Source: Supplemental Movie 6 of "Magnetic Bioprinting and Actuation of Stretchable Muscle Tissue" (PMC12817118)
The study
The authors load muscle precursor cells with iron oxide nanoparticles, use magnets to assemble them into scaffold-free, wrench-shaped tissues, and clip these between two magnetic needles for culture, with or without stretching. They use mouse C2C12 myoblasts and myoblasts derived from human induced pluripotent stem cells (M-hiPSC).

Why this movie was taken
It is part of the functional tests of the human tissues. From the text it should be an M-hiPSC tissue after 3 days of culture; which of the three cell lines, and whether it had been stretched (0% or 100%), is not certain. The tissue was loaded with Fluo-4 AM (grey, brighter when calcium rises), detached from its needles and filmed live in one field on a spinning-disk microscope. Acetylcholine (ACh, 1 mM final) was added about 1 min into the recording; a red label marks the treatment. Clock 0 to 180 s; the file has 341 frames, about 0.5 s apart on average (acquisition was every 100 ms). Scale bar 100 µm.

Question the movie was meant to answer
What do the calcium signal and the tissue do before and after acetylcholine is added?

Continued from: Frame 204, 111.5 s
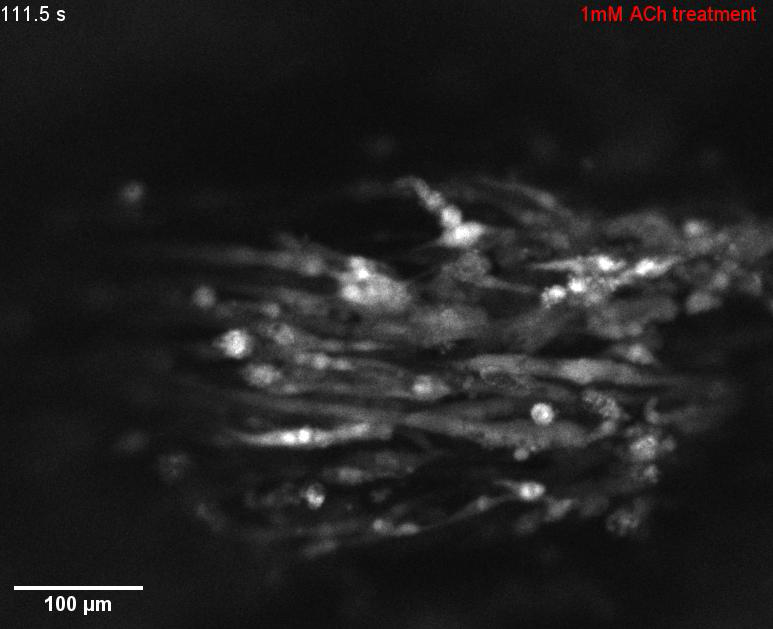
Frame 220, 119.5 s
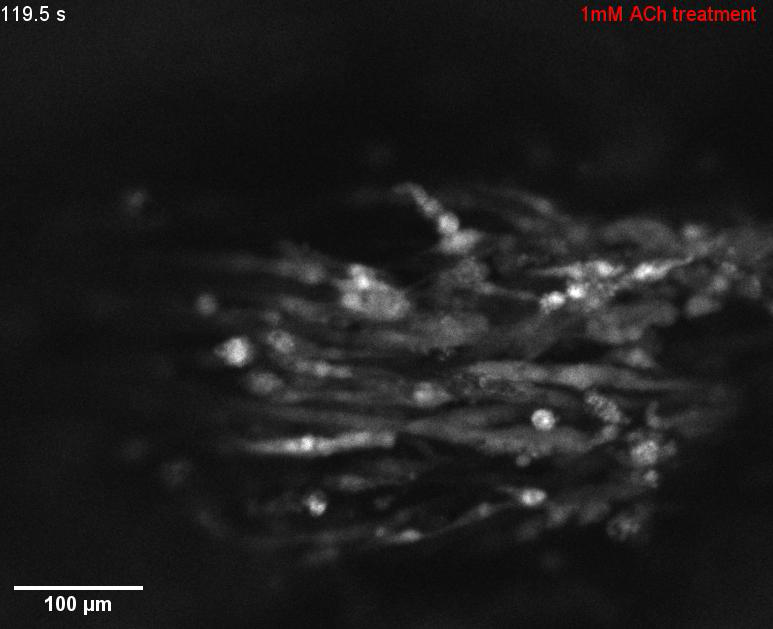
Calcium is now falling in cells that had held out, so the tissue appears to be moving from response into recovery, although single cells still flare. The second bright interior spindle loses Fluo-4 signal gradually along its length after a plateau of some 25 s, and the thick-middled one is well below its peak. The short upper-flank cell dims while the rounded body touching it stays distinct, which favours a calcium fall there over focus alone. Slow decay over seconds suggests that SERCA and surface pumps are gaining on waning entry or release, perhaps as receptors desensitise. However, several rounded cells also blur and dim, so depth drift and bleaching probably add to the fall.

Against this trend, the broad cell beside a steady rounded cell nearly doubles its signal within about two seconds near 114 s and is dim again by 118 s, and a small lower-flank cell peaks at 118 s. Such brief single-cell rises resemble those seen before the drug.

One of the two rounded spots in the interior spindle fades within a few seconds, weakening the hint of two nuclei.

Shortening has nearly stopped, at about a quarter of a percent, while in-plane rotation continues. The tissue does not re-lengthen as calcium falls.

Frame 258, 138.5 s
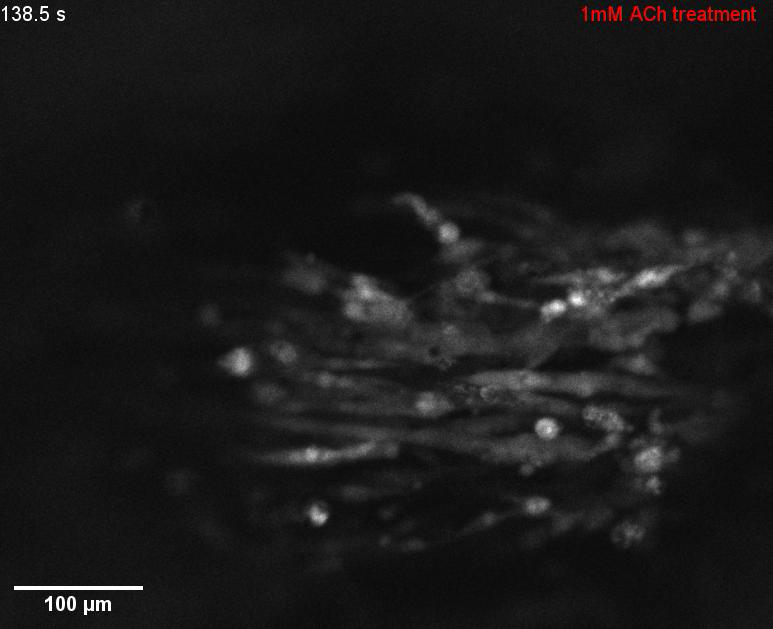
Most of the responding tissue keeps recovering toward low calcium, but many single cells fire late, repeated transients. The interior spindles that led the response lose Fluo-4 signal, as does the short upper-flank cell, while the rounded body touching it persists. This fits SERCA and surface pumps outpacing waning entry or release, although bleaching and a steady depth drift dim the whole field.

Against that trend, the broad cell beside a steady rounded cell brightens again from about 126 s, stays high at 129 to 132 s and fades by 138.5 s, some 15 s after its previous flare. One end of a broad upper-half cell peaks near 129 s, and a cell in the granular cluster falls sooner. The thick-middled spindle also shows short, local spikes on its declining signal. A dozen or more such events occur, much as before the drug, so refilled stores may simply be resuming spontaneous release; continued drug action is possible.

Shortening stops by about 129 s, after a last quarter of a percent. The tissue drifts sideways by about 7 µm while rotating slightly, and it does not relax.

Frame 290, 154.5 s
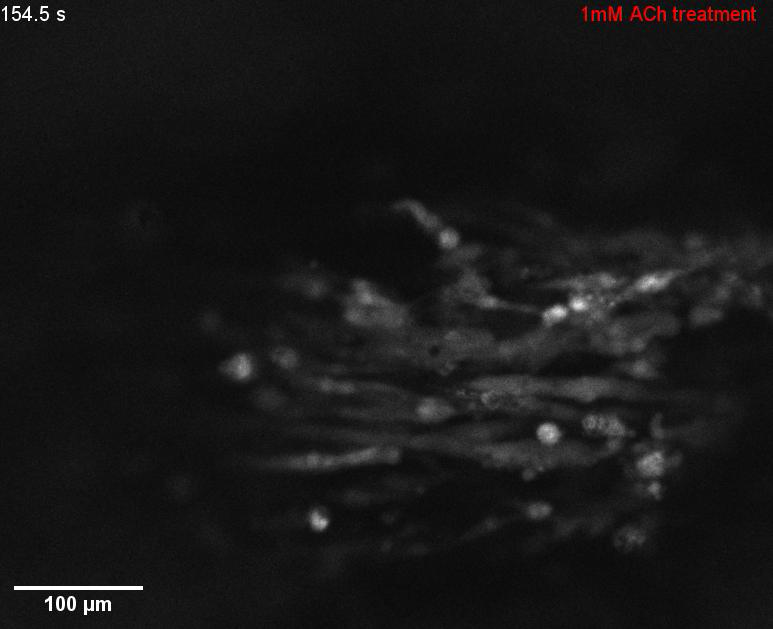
The tissue has no shared calcium response left, but single cells still fire with acetylcholine present. A small cell just below the broad upper-half cells roughly triples its Fluo-4 signal near 143.5 s and is dim again within about 5 s, and small cells in the interior peak near 147.5 and 148.5 s. These brief, local rises resemble those before the drug. Continued firing shows that stores in these cells are not empty, and it need not involve nicotinic receptors, which may well be desensitised by now.

Elsewhere the signal slips gradually in the spindles, but the rounded and granular cells dim too and the visible outline keeps narrowing. Bleaching and drift of the plane toward the tissue surface therefore probably account for much of this decline, and only part can be credited to calcium removal. In one large spindle near the lower flank, a bright mid-length spot fades over several seconds and the cell becomes nearly even along its length; residual local calcium or a nucleus leaving the plane could explain it.

The bundle neither shortens further nor relaxes: it drifts sideways by about 4 µm with no change along its axis. The earlier shortening has therefore outlasted most of the calcium signal, which suggests slow actomyosin tension or passive recoil more than twitch-type contraction.

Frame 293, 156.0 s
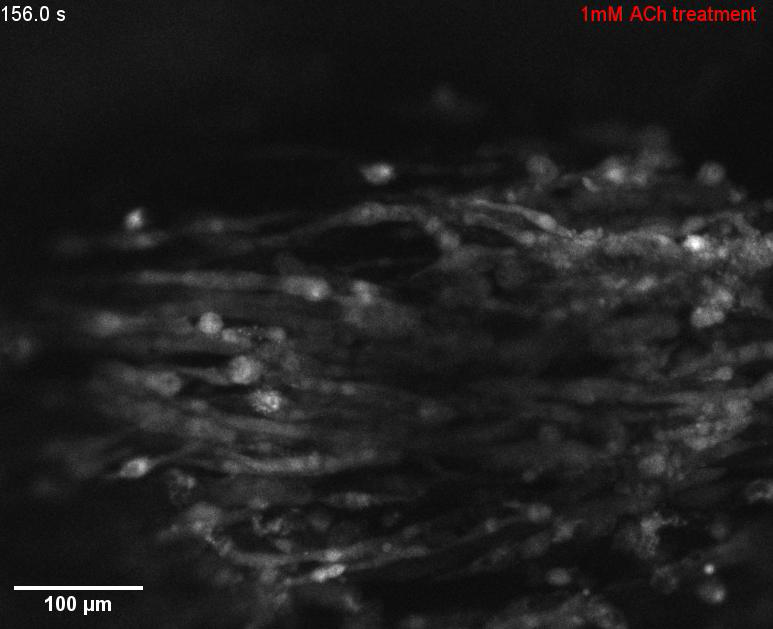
The tissue stays as it was until 155.5 s, with no movement along the bundle. By 156.0 s a different layer of cells is in view, almost certainly through refocusing. A pair of adjoining cells in the upper half and a rounded cell near one end keep nearly the same positions in both planes, so the bundle has neither contracted nor spread. Several flank and end cells that shone at 73 to 93 s and then blurred away are back in view. The rounded cell at the upper flank's end and a tapered cell on the lower side, both near the display limit then, are now only about half as bright, so their calcium has probably fallen; bleaching and focus contribute.

This layer shows long, slender spindles and processes along both flanks, mixed with rounded and granular cells, so the shared alignment extends through more than one layer. Its outline is wider and its centre dim and hazy, as expected if the plane now lies deeper and overlying cells scatter light. The spindles I called "interior" were therefore probably near the surface, where acetylcholine would arrive early; the slow response described from them may not represent the whole tissue.

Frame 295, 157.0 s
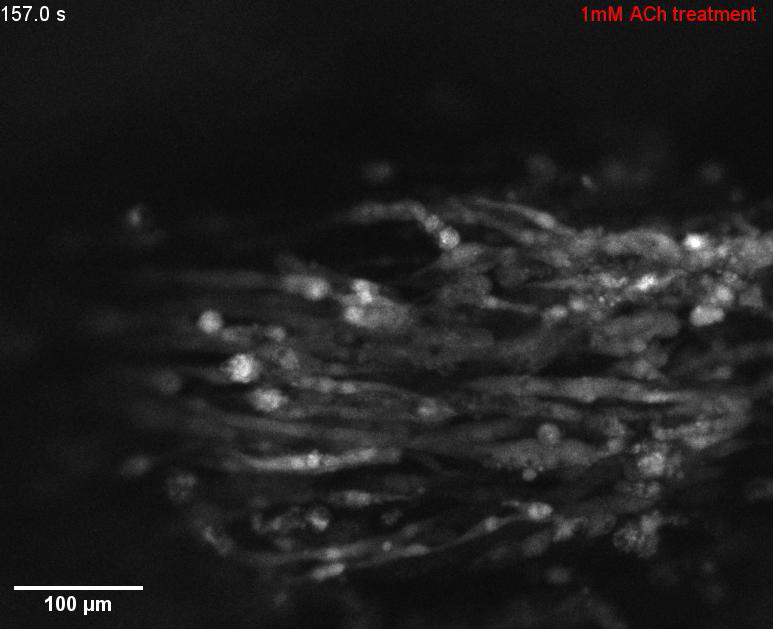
Another depth step, not a new acetylcholine response, brings the tissue back to nearly the layer recorded before the drug and at the height of the response. The cells hold steady Fluo-4 signals from 156.0 to 156.5 s; at 157.0 s central spindles, granular cells and rounded cells sharpen and brighten together while cells along both flanks and at the free end fade, as refocusing would do. Cells seen at both depths stay within about 1 to 2 µm, so the bundle neither shortens nor relaxes.

Because the same cells are in view again, the fall in calcium can now be judged fairly. The bright tissue is about a third dimmer than at 87 to 88 s, the thick-middled spindle has lost about two thirds of its peak signal, and the teardrop-shaped cell about half. Many cells remain above their level at 60.5 s. The calcium response has therefore largely but perhaps not fully subsided, and a good part of the steeper dimming up to 155 s was the plane drifting away. The shortened, widened shape is unchanged in this matched layer, so it was a real deformation.

Elongated cells lie side by side, some over 100 µm long with thick middles and tapering ends. That suits force transmission along one axis, but whether they are fused myotubes remains unknown.

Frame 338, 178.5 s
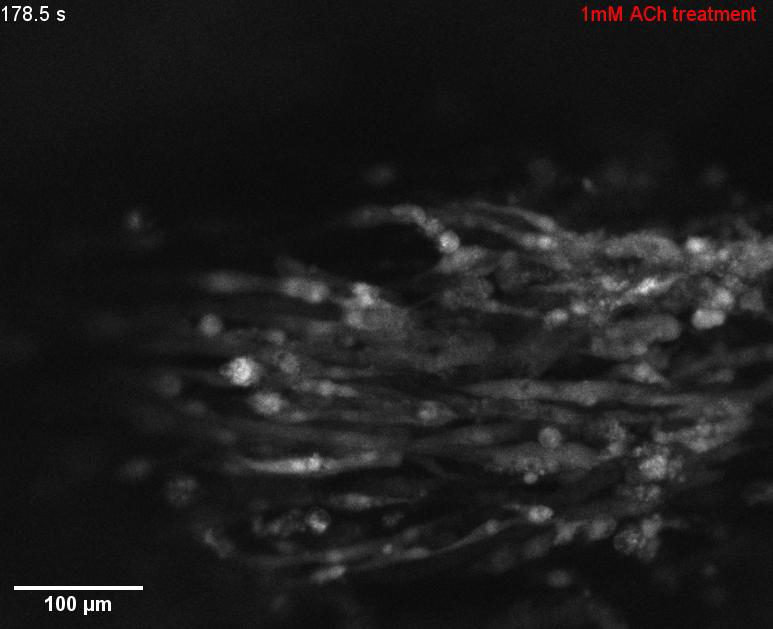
Individual cells still produce many calcium transients nearly two minutes after acetylcholine was added. One tapering end of a long central spindle, or a thin cell overlapping it, brightens at 160.5 s and fades by 164 s while the thick middle holds steady. An arched cell at the upper flank doubles its signal at about 166 s and recovers within some 5 s; it is probably the same cell that fired near 56 s, before the drug. A small cell at the lower flank, beside the granular cells, shines at 168 to 171.5 s and is fading by 175 s. One end of a broad upper-half cell fires near 158.5 s and again near 173 s. More than ten other cells flare briefly while their neighbours stay steady, which favours calcium over focus. By 178.5 s a cell at the upper flank and part of a spindle near the free end stand out, but their course is unfinished.

These scattered rises resemble those before the drug in size, duration and number, and some cells fire in both periods. They are therefore probably spontaneous store release or intermittent depolarisation; continued drug action is possible. General dimming fits bleaching with slight depth drift.

The bundle drifts sideways by about 3 µm with no shortening along its axis, so these transients drive no visible tissue contraction.

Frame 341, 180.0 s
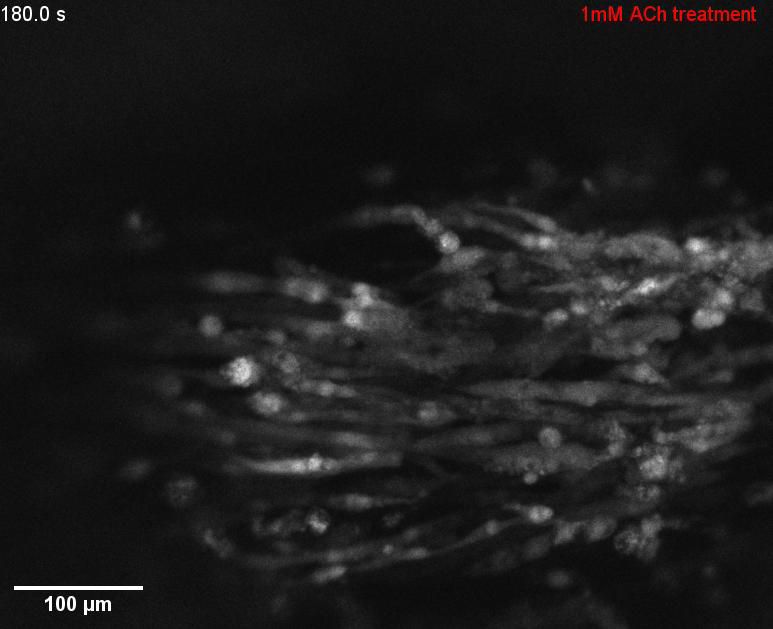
Single cells are still raising calcium as the recording ends. A small rounded cell, or one end of the broad cell it touches, gains Fluo-4 signal step by step from 178.5 to 180.0 s, its third rise since about 158 s, while the bright cell just above it holds steady. A slender spindle above the bright free-end spindle and a few other cells brighten too. Such local gains in a stable plane favour calcium over focus, but none is seen to fall. Nothing moves along the bundle.

Overall, single cells fired spontaneously throughout. On top of this, acetylcholine addition was followed by a slow rise in most of the bright tissue from about 74 s, perhaps already begun by 73 s, first on the lower side and later toward the upper flank, and then by a fall that was largely complete in the matched layer at 157 s. The bundle shortened slowly by about 5% and widened by about 2% between 73 and 129 s, with no twitch and no relaxation; since it started about 2% stretched, elastic recoil may account for part. This suggests partly developed, cell-by-cell coupling. The missing frames, the displacement, refocusing and the lack of a vehicle control leave the drug a probable, not proven, cause.

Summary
This scaffold-free human bundle contains aligned, elongated myogenic cells. Acetylcholine should depolarise them, release stored calcium and engage myosin. Before the drug the tissue was calm as a whole, but ten or more single cells fired brief calcium transients in every 20 s, some repeatedly. Acetylcholine was added by 60.5 s. Between 61.0 and 71.5 s, in a gap without frames, the tissue moved bodily by about 200 µm and rotated about 10°, with changes of depth around it. Added fluid is the likeliest cause. From 73 s nearly the original layer is back in view, so many cells can be compared with their own baseline.

From about 74 s, and perhaps already by 73 s, calcium rose over seconds in most of the bright tissue, first on the lower side and about ten seconds later toward the upper flank. One thick-middled spindle rose about eightfold, to near the display limit, by 83–87.5 s; cells near the upper flank peaked at about 100–108 s. Signals then fell as SERCA and surface pumps presumably restored calcium. In the matched layer at 157 s the bright tissue was about a third dimmer than at its height; the deeper apparent fall by 155 s came partly from focus drift. No twitch appeared. The bundle shortened slowly by about 5% (3.5–6% depending on the region) while widening by about 2%, stopped by about 129 s and did not relax.

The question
The movie answers this fairly well for calcium and partly for movement. Before acetylcholine (0–60 s), the tissue shows scattered spontaneous single-cell transients, slight drift and no shortening. Afterwards, calcium rises slowly in most of the bright cells (75–104.5 s; see 83.0 s), then falls (111.5–157 s; see 157.0 s), while single-cell firing continues to the end. The thick-middled spindle is the best evidence: it rises well above its own baseline and later loses two thirds of its peak, whereas some neighbours stay level. Some rounded cells rise as well. In another recording of the same study, labelled for the same treatment (Supplemental Movie 7), the tissue brightens strongly within about 5 s of the label. In human muscle bundles from pluripotent stem cells, 10 mM acetylcholine gives a fast calcium rise and a slow fall (PMC5760720). The tissue does deform: shortening with widening, in cells that stay in focus, is not drift or tilt. Active contraction is still not proven, because the displaced tissue began about 2% longer than before the drug and ended only about 1% shorter, so elastic recoil could explain much. The missing frames could hide a fast response, and without a vehicle control acetylcholine remains a probable cause.

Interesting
1. Single cells raise calcium for several seconds before the drug, during the decline and until the end, and some probably fire in both periods. This could be spontaneous store release or repeated depolarisation in immature cells. I am confident that the transients are real, but not of their mechanism. Long drug-free recordings with tetrodotoxin, IP3-receptor or ryanodine-receptor blockers would test it.

2. Responding cells rise and decay on staggered schedules, ordered broadly from the lower to the upper flank. Slow drug entry is the simplest reading; differences in maturity or receptors, slow muscarinic signalling, or a slow roll of the bundle through the plane could contribute. Confidence is moderate. Volumetric ratiometric imaging, rapid perfusion, α-bungarotoxin or atropine, and later staining of the same cells for myosin and acetylcholine receptors would separate these.

3. The tissue shortened and widened slowly and kept that shape while calcium fell. Actomyosin tension that outlasts the calcium signal, or elastic recovery after being pushed and slightly stretched by added fluid, would both do this. The deformation is clear; its cause is not. Vehicle addition, myosin inhibition and force recording on anchored tissue would test it.

